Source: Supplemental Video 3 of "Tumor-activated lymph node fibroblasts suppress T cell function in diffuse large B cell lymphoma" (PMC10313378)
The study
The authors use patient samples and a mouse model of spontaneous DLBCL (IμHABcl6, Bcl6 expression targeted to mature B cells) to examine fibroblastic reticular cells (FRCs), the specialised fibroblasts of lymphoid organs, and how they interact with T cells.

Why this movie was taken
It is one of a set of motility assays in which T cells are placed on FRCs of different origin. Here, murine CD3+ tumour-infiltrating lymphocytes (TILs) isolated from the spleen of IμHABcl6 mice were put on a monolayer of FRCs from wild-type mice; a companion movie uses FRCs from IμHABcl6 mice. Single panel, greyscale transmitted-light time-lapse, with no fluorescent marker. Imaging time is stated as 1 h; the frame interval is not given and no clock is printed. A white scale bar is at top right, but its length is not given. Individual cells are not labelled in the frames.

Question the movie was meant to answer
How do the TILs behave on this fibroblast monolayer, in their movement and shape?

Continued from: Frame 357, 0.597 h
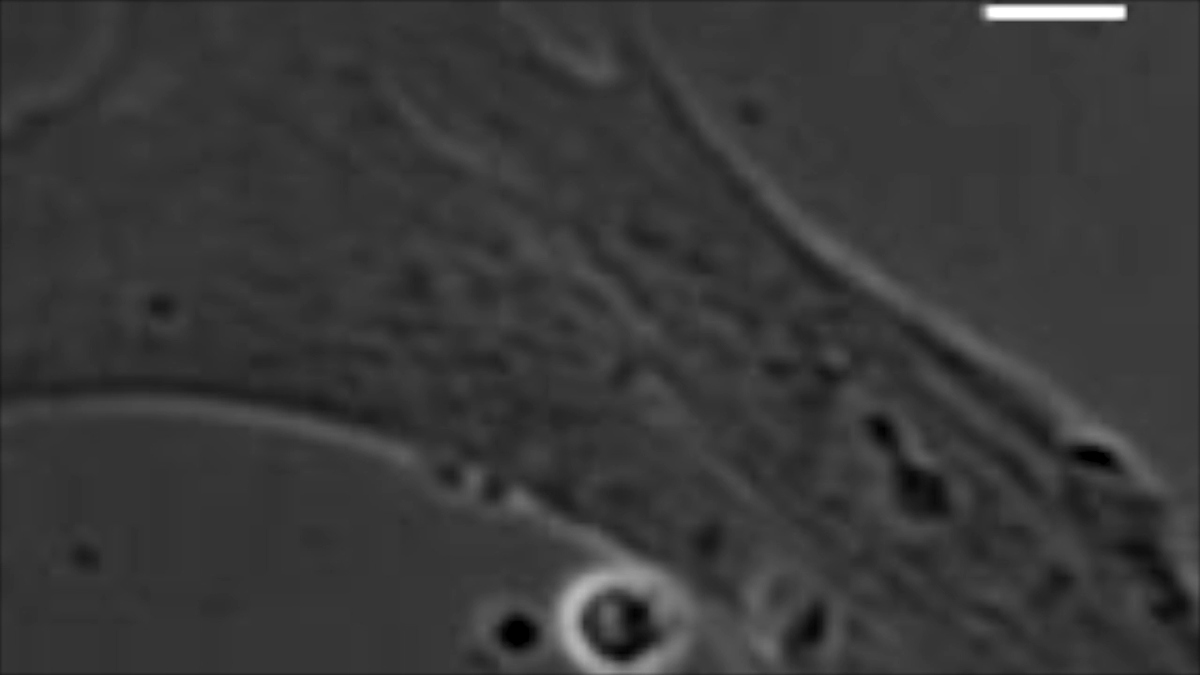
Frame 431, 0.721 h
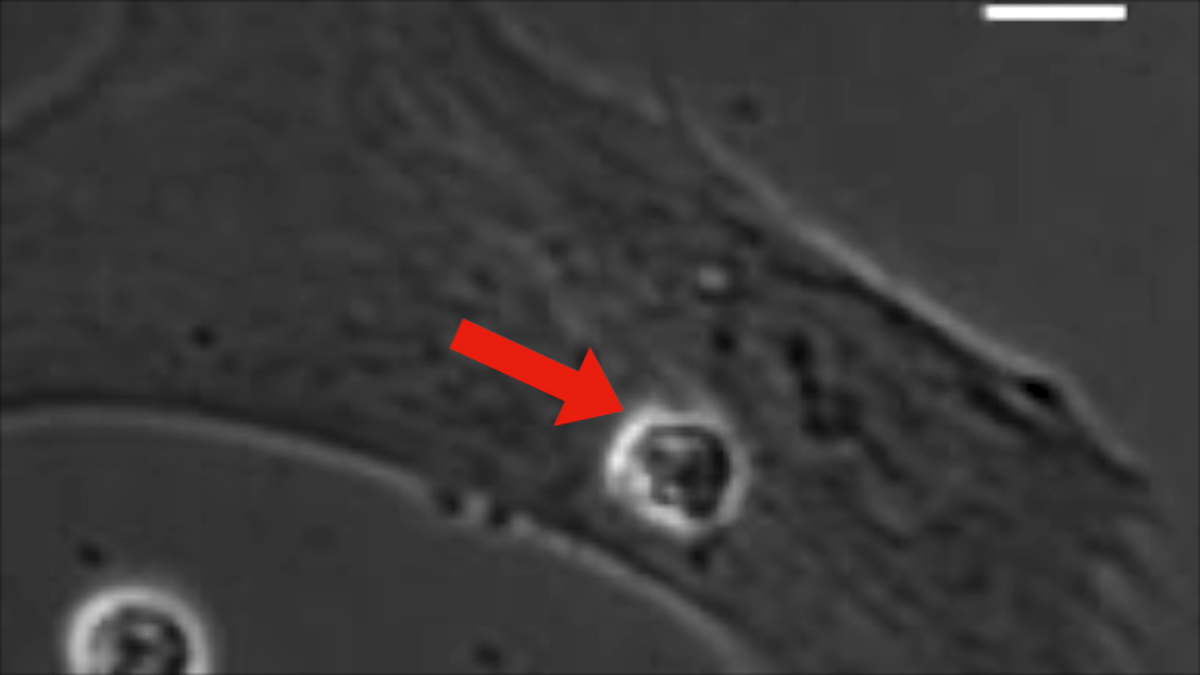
The FRC suddenly retracts one end just as a crawling TIL reappears on it. Within about three minutes, the nucleus and the far-margin corner move together by roughly 0.6 of a TIL diameter along the fibroblast, bare substrate opens at that end and fine parallel lines like retraction fibres remain there. Substrate marks stay fixed. An adhesion at that end probably let go and actomyosin tension pulled the cell body forward. Slow drift came before, but the fast phase coincides with the TIL's arrival from that end, so the TIL could have helped, or been carried in; one coincidence cannot decide.

The TIL is possibly the one that left, though its time out of view hides its identity. It rounds up with a small tail, backs toward the near margin, becomes angular with a dark process as it slips partly out of view, and returns as a spindle aligned with the FRC. Within the next minute and a half it compacts again, about one body length farther along. Stretching and then shortening with net advance fits actin protrusion followed by myosin contraction, so here rounding is probably part of a crawling step.

The round cell at the margin moves off unspread, and the body over the FRC is gone, so neither attached firmly.

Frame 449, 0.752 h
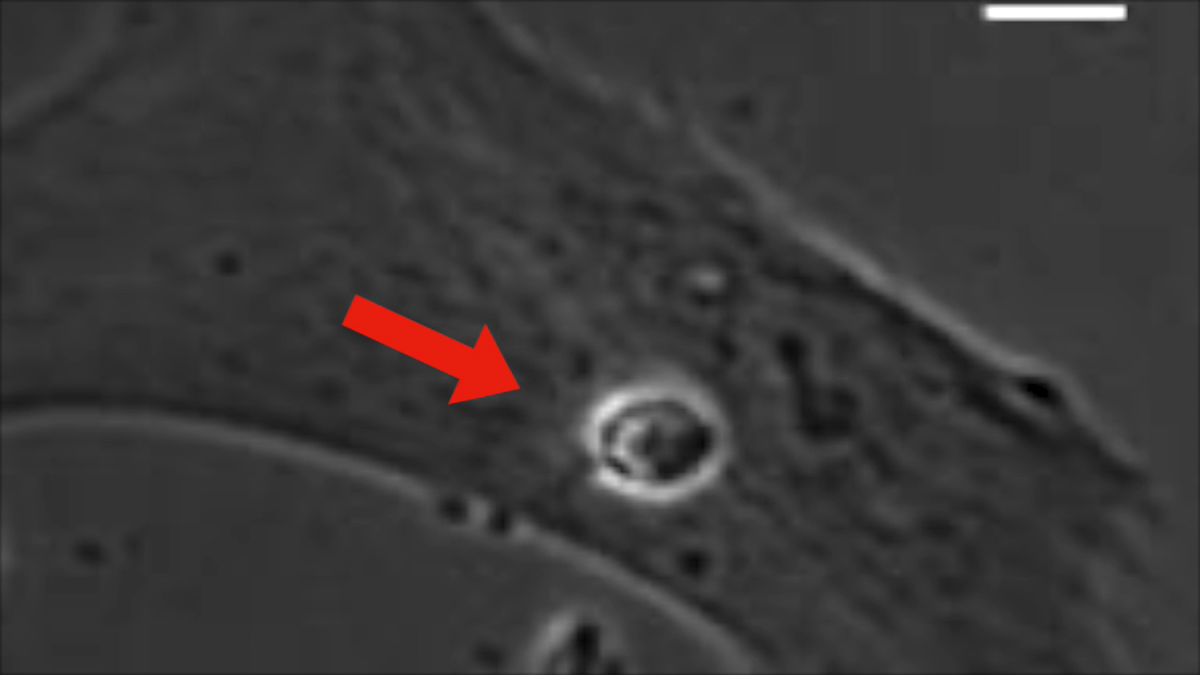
The TIL pauses as a compact cell, then starts to polarise again with little travel. Within about half a minute it loses its angular outline and becomes nearly circular with an unbroken bright rim. Half a minute later a small refractile knob with a fine spike appears on the side facing away from the FRC nucleus. By the next image the knob is gone, the body has become oval and its centre has shifted that way. A bleb or short actin protrusion was probably absorbed as the body followed, though a single brief knob cannot distinguish these. Net displacement is only about a quarter of a cell diameter, so this looks more like probing than a committed step.

The dark speck beside the TIL stays behind on the FRC as the cell shifts, so it is probably not a uropod.

The FRC's nucleoli and margins hold nearly still, suggesting its earlier contraction has eased. Over bare substrate the round cell drifts out of view, and another, irregular body comes partly into view near the margin.

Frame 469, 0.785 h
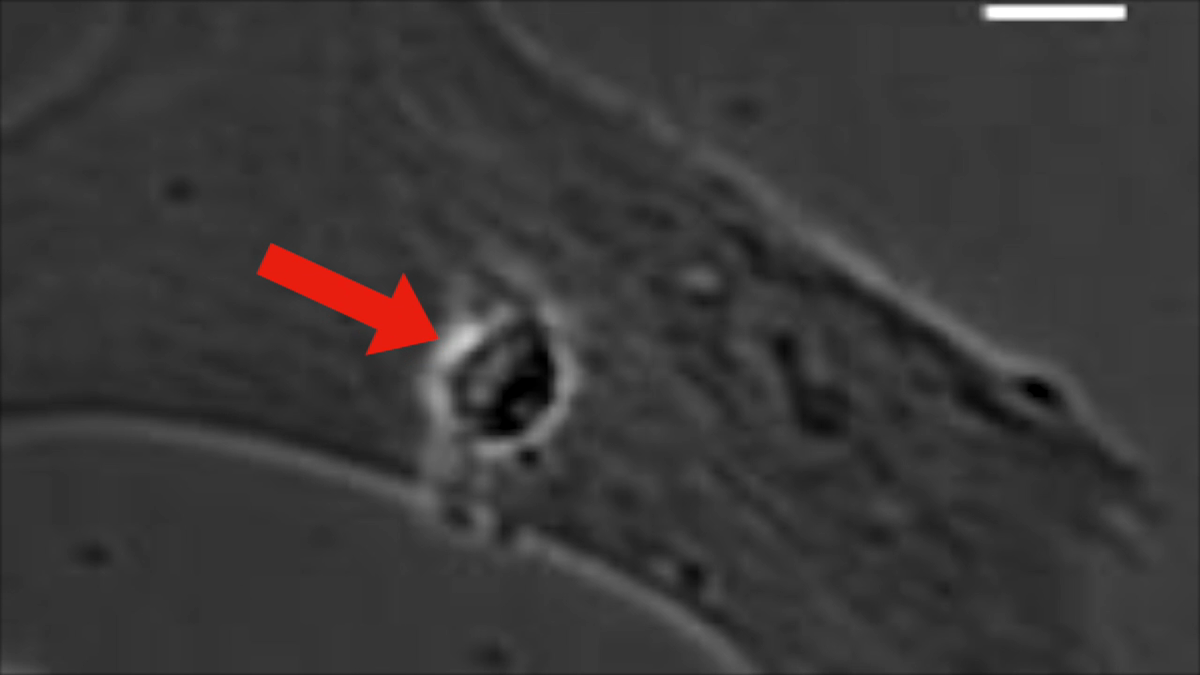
The TIL now turns its probing into a real step, moving about one cell diameter along the FRC, away from its nucleus. Within about half a minute, irregular projections appear on the side that had carried the knob. Over the next half minute the cell flattens into a broad, ruffled front with a compact, bright-rimmed rear, and roughly half the net displacement falls in this burst. The knob therefore probably marked the new front, which favours actin protrusion over a passing bleb.

The body then gathers into a teardrop tilted toward the far margin, as myosin contraction drawing in the rear would produce, and travel slows. By the end, the TIL is an oval with a faint veil on that side and a pale extension reaching the near margin, possibly a thin lamella or an out-of-focus body beneath it. Its next direction is therefore unsettled.

Loose bodies pass over the FRC and bare substrate without lasting contact. The FRC's nucleoli and margins hold, so the step is probably the TIL's own.

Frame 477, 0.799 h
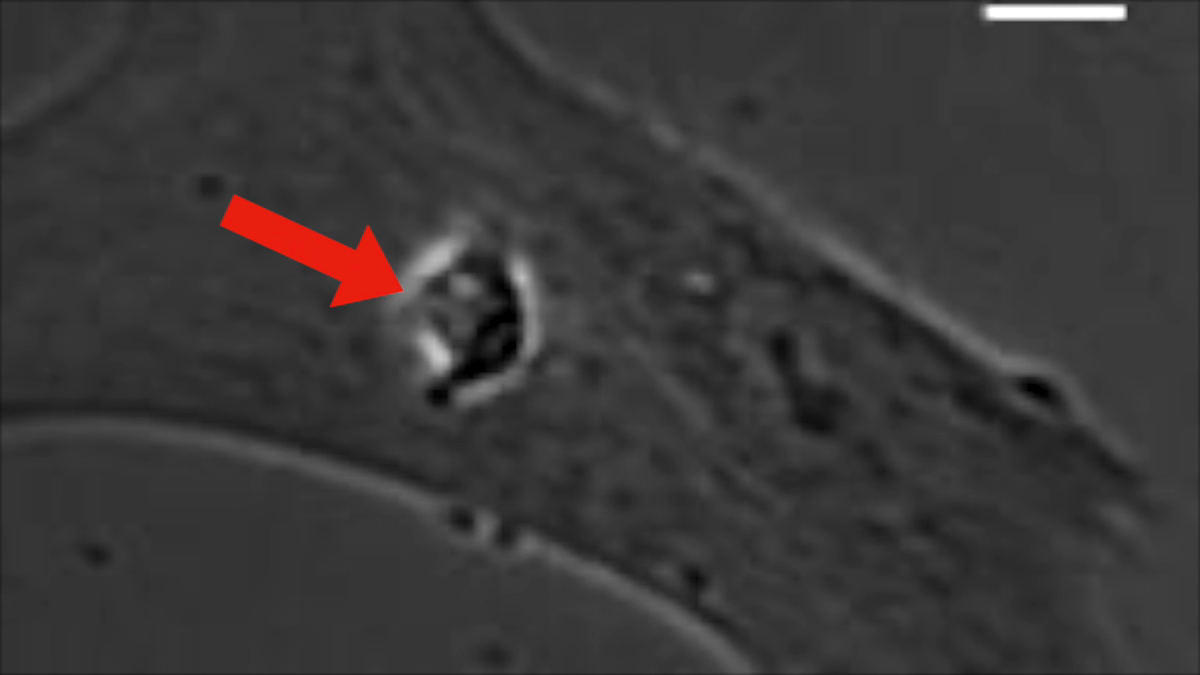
The TIL settles the direction left open before: it moves about half a diameter away from the near margin, toward the far margin and slightly farther from the FRC nucleus. The pale extension to the near margin disappears first, while a thin, dark-edged lobe forms on the opposite side. About half a minute later the body has moved to where the lobe was, becoming angular with a small dark knob behind. This order suggests that an actin-rich protrusion formed the new front and myosin contraction brought the body up, leaving a uropod-like rear. The knob could also be adhering debris.

The extension was either a retracted lamella or an out-of-focus body that drifted off. Small bodies stay on the near margin where it ended, so they are probably debris or FRC structures, not part of the TIL.

A loose, paired body passes briefly over the FRC without attaching. The FRC's nucleoli and margins hold, so the TIL is probably moving itself.

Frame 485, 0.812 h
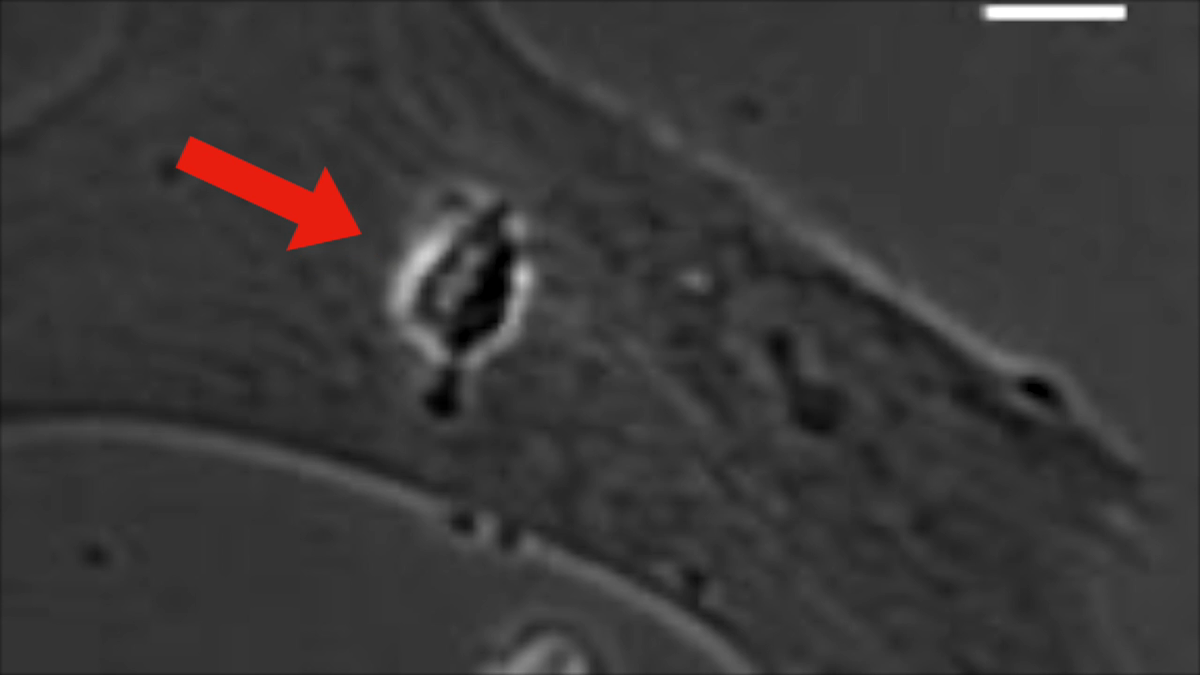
The TIL stretches into a clearer front-to-rear layout, with its rear still anchored to the FRC. Its body becomes a narrow oval, tapering away from the near margin under a faint pale fringe that is probably a thin protrusion. It shifts only about a quarter of a cell diameter that way and slightly farther from the FRC nucleus. The small dark knob stays in place, now joined to the body by a thin stalk. A knob left behind yet still connected favours a uropod tip held by integrins, with protrusion pulling the body ahead of it, although debris tethered to the membrane could look similar. This is one abrupt change, and the cell image then seems simply held, so its later stillness is not evidence of a pause.

The FRC's nucleoli and margins do not move, so the stretch is probably driven by the TIL. Another rounded cell comes partly into view over bare substrate, too briefly to judge its attachment.

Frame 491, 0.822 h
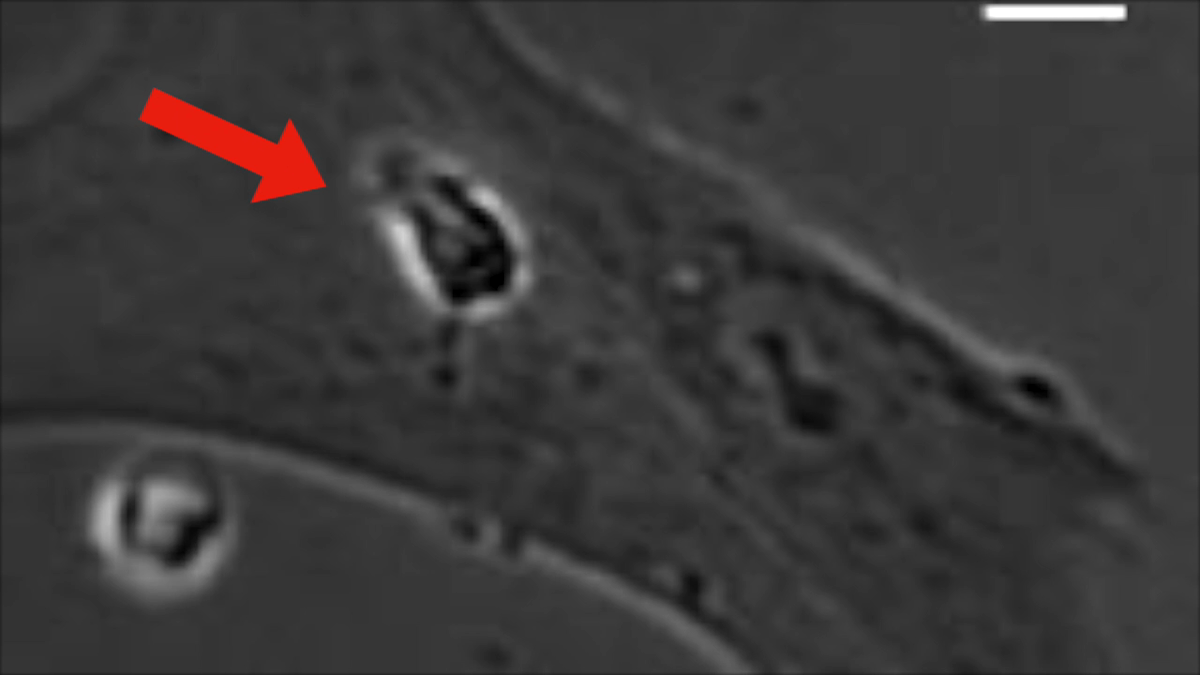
The TIL turns its anchored stretch into a step. Over about 35 seconds it moves roughly a third of a cell diameter away from the near margin and swings its front to point along the FRC, away from the fibroblast's nucleus. The body first becomes angular, pulling out the stalk while the knob stays put. Later the cell narrows and tilts, with a faint-edged lobe at its new front, and the knob shrinks and shifts toward the body on a much thinner stalk. A knob that thins and follows favours a uropod or retraction fibre over fixed debris. Integrin contacts at the rear are probably giving way as myosin contraction draws it in while actin protrusion rebuilds the front.

Over bare substrate, the round cell travels two to three diameters alongside the near margin without polarising, far faster than the TIL, so it is probably carried by flow. The FRC barely changes.

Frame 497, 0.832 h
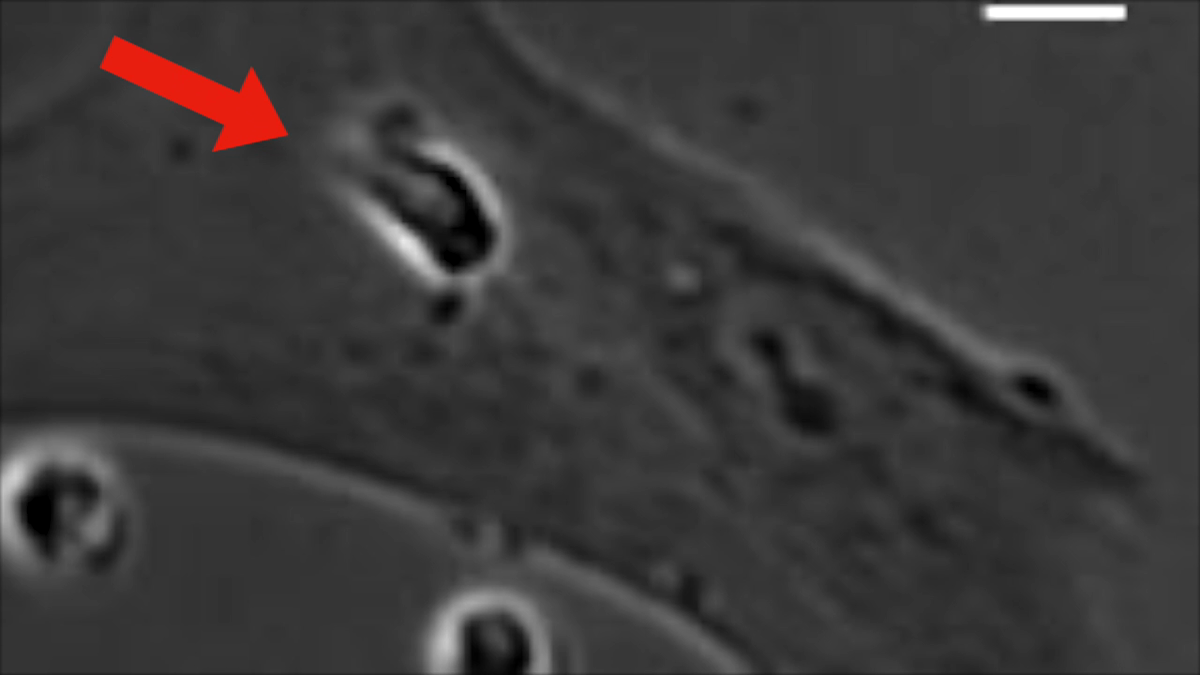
The TIL completes the step by hauling in its rear. In one abrupt change, the knob moves about half a cell diameter, the thin stalk disappears and the knob ends tucked against the back of the cell, while the body moves only about a third of a diameter along the FRC, away from the fibroblast's nucleus. A rear that catches up faster than the body advances is what myosin contraction would produce once integrin contacts there let go, so the knob was almost certainly a uropod tip or retraction fibre, not debris fixed to the FRC.

At the front, the faint-edged lobe advances with the body and a pale fringe widens beside it, probably a thin actin-rich lamella. The cell is narrower and longer, so protrusion and rear retraction now act along one axis and the new polarity is holding.

Over bare substrate, two rounded cells lie near the FRC margin, one newly in view, neither visibly polarised. The FRC's nucleoli and margins stay put, so the pull leaves no visible deformation in it.

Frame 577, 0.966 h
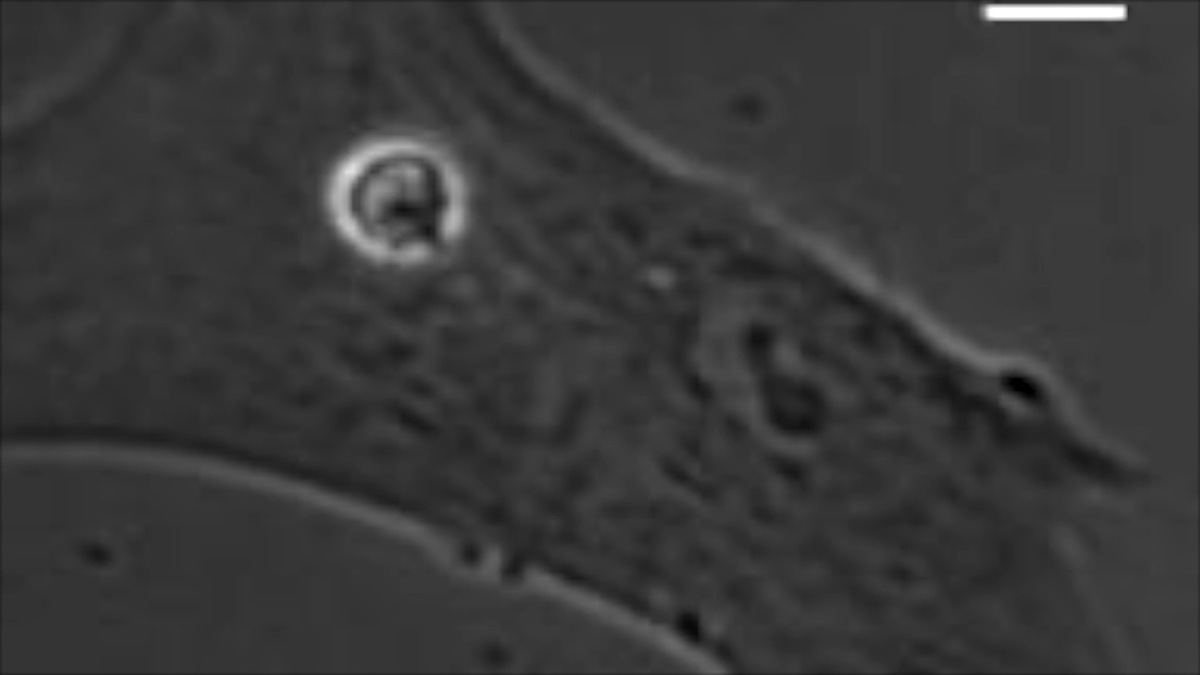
The TIL advances a little farther, then loses its polarity and ends as a compact round cell. Half a minute into the interval a thin stalk again stretches behind the body, its tip close to where the knob had lain, so the rear had not let go completely; it is gone from that place half a minute later. Within about 90 seconds the cell has advanced about half a diameter while broadening into a teardrop, with only a faint pale front left and a fine fibre trailing along the FRC. It then rounds under a nearly unbroken bright rim, trailing a forked tail toward the FRC nucleus. The tail swings, shortens and vanishes over about four minutes as the body slips back nearly half a diameter, cancelling much of the advance.

Actin protrusion has probably collapsed while cortical myosin rounds the cell and draws in the uropod. A swinging tail suggests that its integrin anchorage was loose. Partial detachment is possible, but the cell stays on the FRC, unlike the round cells swept past on bare substrate.

The FRC's near margin creeps outward and its nucleus shifts slightly toward the TIL, so movement of the fibroblast beneath could contribute to the slip.

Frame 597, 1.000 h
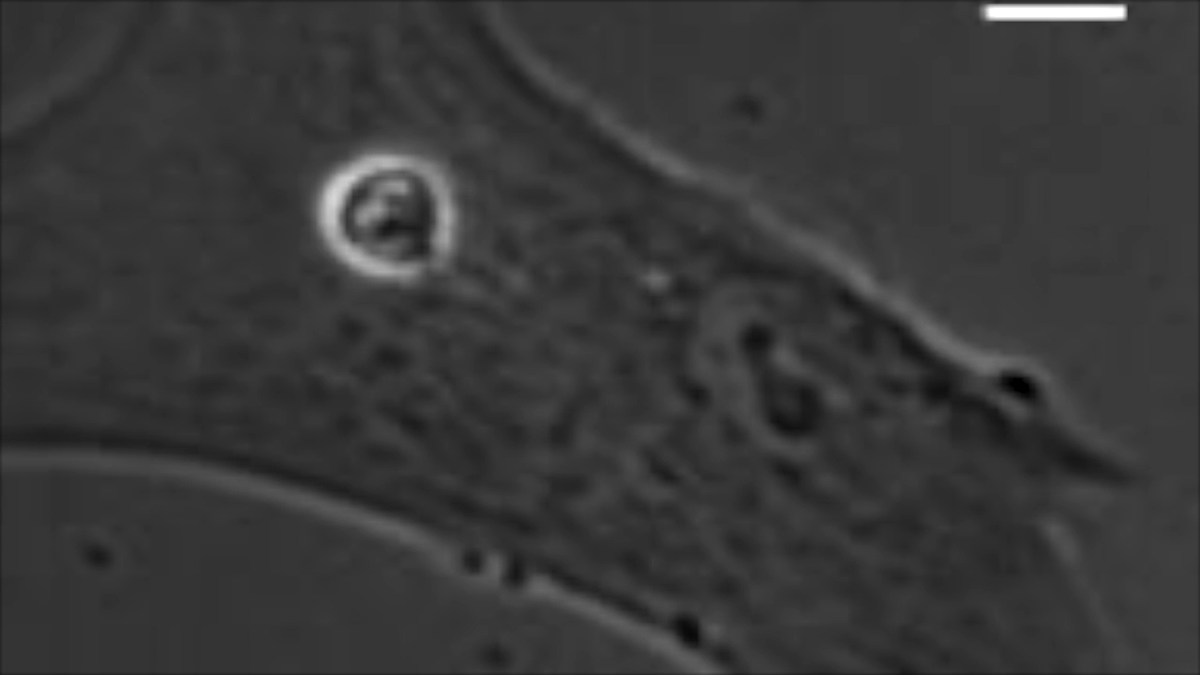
The TIL ends the hour round and still on the FRC, without starting a new step. Over about two minutes it drifts only about one-tenth of a cell diameter, toward the near margin and slightly away from the FRC nucleus. A dark notch breaks its bright rim on the side where the forked tail had been, and this gap narrows until the rim is nearly continuous. The last of the uropod is probably being absorbed as cortical tension rounds the cell, though a slight tilt could also close the gap. No protrusion precedes the drift, so passive settling or weak adhesion is as likely as crawling.

The FRC's pointed corner beyond its nucleus draws in slightly while substrate marks stay fixed, suggesting slow contraction or loss of adhesion there.

Across the movie, FRC-bound TILs alternate between stretching, short steps, reversals and rounding. They can polarise and travel on healthy stroma: the later TIL covered about four diameters in ten minutes in one broadly constant direction, though with a rounded pause within it. Polarity was otherwise short-lived, and few cells are visible.

